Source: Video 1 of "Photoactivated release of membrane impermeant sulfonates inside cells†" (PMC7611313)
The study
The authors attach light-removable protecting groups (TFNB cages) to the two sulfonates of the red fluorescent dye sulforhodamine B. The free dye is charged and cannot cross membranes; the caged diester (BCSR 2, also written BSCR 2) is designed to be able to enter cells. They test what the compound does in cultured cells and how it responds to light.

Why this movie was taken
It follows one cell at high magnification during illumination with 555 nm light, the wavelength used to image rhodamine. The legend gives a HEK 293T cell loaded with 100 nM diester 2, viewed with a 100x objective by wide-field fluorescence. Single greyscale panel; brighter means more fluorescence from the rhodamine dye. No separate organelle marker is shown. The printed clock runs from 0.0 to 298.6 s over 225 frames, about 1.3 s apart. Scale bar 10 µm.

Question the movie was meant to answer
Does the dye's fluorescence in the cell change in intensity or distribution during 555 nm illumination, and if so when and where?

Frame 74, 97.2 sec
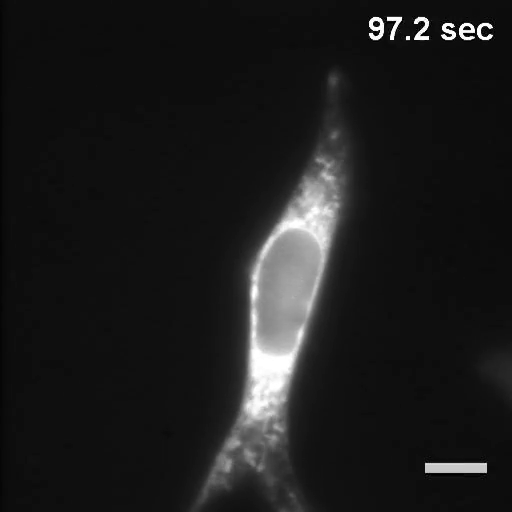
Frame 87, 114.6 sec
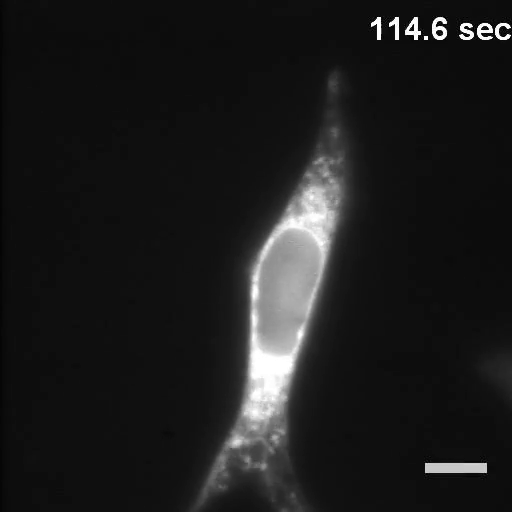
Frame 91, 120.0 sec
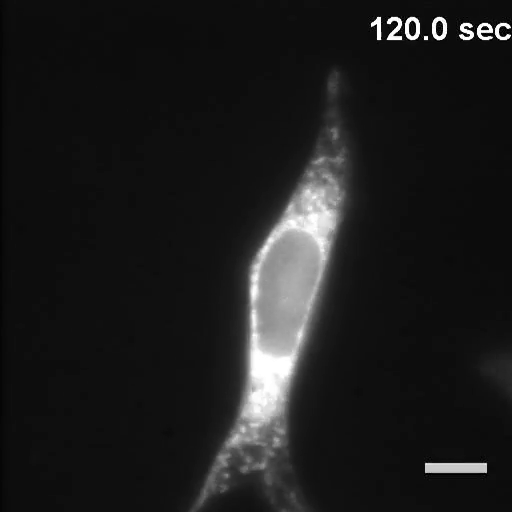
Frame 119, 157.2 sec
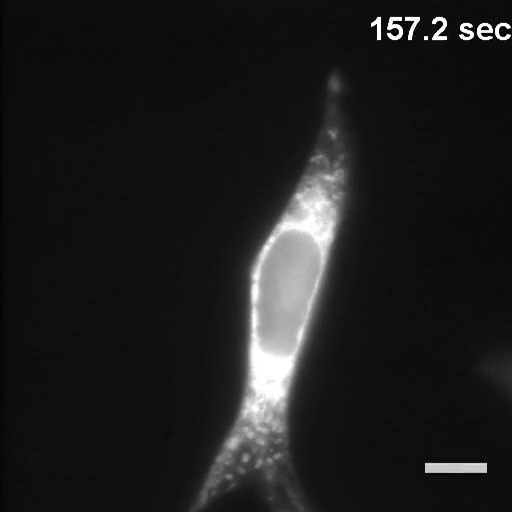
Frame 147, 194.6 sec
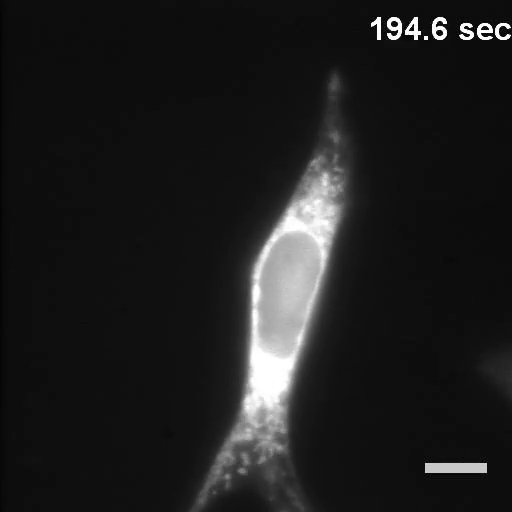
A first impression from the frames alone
Nuclear dye signal decouples from the organelles and overtakes them. For about the first minute, nucleus and unsaturated cytoplasm brighten in step. The nucleus then keeps rising to about twice its start, while the unforked granular mass levels off from about 157 s and ends no brighter than the nucleus. A uniform rise in brightness where the dye already sits would keep the ratio fixed, so the dye's location, or its local bleaching, must also change. Freed anionic dye entering cytosol and nucleoplasm is the likely reading. Blur from the growing perinuclear caps and preferential bleaching in organelles are the main rivals.

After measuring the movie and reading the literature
Light-freed dye brightens the nucleus beyond organelles
Under yellow light the dye signal in the nucleus keeps climbing after the signal over the mitochondria-rich cytoplasm has levelled off, and the paper itself plots this for one cell and attributes the spread to freed dye leaving mitochondria.

What cannot be tested comes first: there are no optical sections, bleaching curve, nuclear FRAP or dark period in these movies, so why the nucleus gains is inferred. That it gains more than the organelles is measured.

The caged dye starts on mitochondria-like granules with a weaker nuclear signal. In the one cell of the main movie, the never-saturated nucleus rises 2.18x; the unforked cytoplasm rises 1.55x, and its practically unsaturated outer parts 1.41x and 1.60x. In the first minute slopes are similar (41 against 31-42% of start per minute); later they are 16.6 against 1-8.5. Onset is 67-139 s depending on region. 'Overtakes' holds only for some regions: the outer granules were dimmer than the nucleus from the start.

Sideways blur is not the cause: outside the left rim gains about 4 grey, inside at equal distance 99-114, with least gain beside the saturated cap. Light from cytoplasm above and below the nucleus is not excluded.

Video 2 repeats it in 7 of 7 nuclei. Using fixed unsaturated annuli, the ratio rises from 52 to 195 s with either background, for example 0.51 to 0.76 and 0.77 to 1.11; nuclei still rise at the end while cytoplasm falls 3-7% in 6 of 7. Video 3 does not repeat it: over 108 s cytoplasm is still rising in 4 of 4 cells, and only one, the one without clipping, shows a clear rise in raw ratio. Video 4 is not testable.

Evidence on movement is mixed. Granule contrast falls late in 4 of 4 Video 2 boxes and 2 of 3 main-movie regions. In the main movie the floor between granules rises in 3 of 3 regions, as dye leaving granules predicts; in Video 2 after 104 s it does not, which fits bleaching better. I put redistribution at 60%, bleaching-led at 25% and in-place dequenching at 15%.

The source paper already contains the finding. Fig. 5C plots nucleus and cytosol for what appears to be this cell: the curves part after about 0.7 min and end near 1.97 and 1.67. The text says the dye redistributes and explains it by water-soluble sulforhodamine leaving the mitochondrial surface. Fig. S2 shows the starting mitochondrial pattern; FCCP does not alter it in HeLa cells. A related rhodamine 123 shift, driven by potential loss, is in PMC10242765. The observation is sound but ordinary for this paper; only checks are added here.

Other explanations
1. Organelle bleaching plus uniform uncaging, little movement: about 25% as main cause. For: cytoplasm falls in 6 of 7 Video 2 annuli, and the inter-granule floor does not gain late. Against: in the main movie the floor rises 1.4-1.6x (3 of 3 regions) while contrast falls in 2 of 3. Not excluded.
2. In-place dequenching: caged dye already in the nucleoplasm is more quenched in water than membrane-bound dye, so gains more on uncaging: about 15% as main cause. For: substantial nuclear signal at frame 1; caged dye almost fully quenched in buffer (118-fold; Fig. 3). Against: does not alone make cytoplasm fall. Not excluded.
3. Blur from the perinuclear caps: under 5% as main cause for lateral blur. Against: 10-30 px outside the left rim gains 3.5-4.3 grey against 99-114 at the same distance inside, and gain is lowest beside the saturated cap. Light from cytoplasm above and below the nucleus is not excluded, but should follow the cytoplasm's plateau.
4. Display clipping: shapes the caps only; the effect remains in unsaturated regions.
5. Potential loss releasing a cationic dye: under 5%; localisation unchanged by FCCP in the paper's HeLa cells.
These can act together.

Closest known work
PMC7611313 (source, opened): same cell, same two traces, same explanation. Left over here: only the blur test, the 7-cell ratio in Video 2 and granule contrast, which are checks rather than a new finding.
PMC10242765 (passages opened): added DNP redistributed rhodamine 123 'along the cytoplasm and nucleus'. Same: a rhodamine moves from mitochondria to nucleus. Differs: cause is potential loss, not a charge change of the dye.
PMC11267537 (searched for nucleus/diffusion/leak terms, no match).
PMC5404225 (abstract only): irradiation makes mitochondria lose TMRE; different dye and trigger.

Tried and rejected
Forked-side cap as comparator: rejected, 100% saturated at the end. Lateral blur as source of nuclear gain: rejected by the inside/outside comparison. Early Video 2 ratios: not used, 15% of frame-1 pixels are zero and background rises until about 52 s. Hand-placed Video 2 cytoplasm spots (fall of more than 5 grey in 5 of 7): replaced by fixed annuli (fall in 6 of 7); the two disagree for cell A (falls in the spot, flat in the annulus) and cell D (the reverse), so the cytoplasmic fall is less secure per cell than the ratio rise. Granule contrast: weak support only, granules move. Edge fold-change maps: rejected, cell boundary shifts.

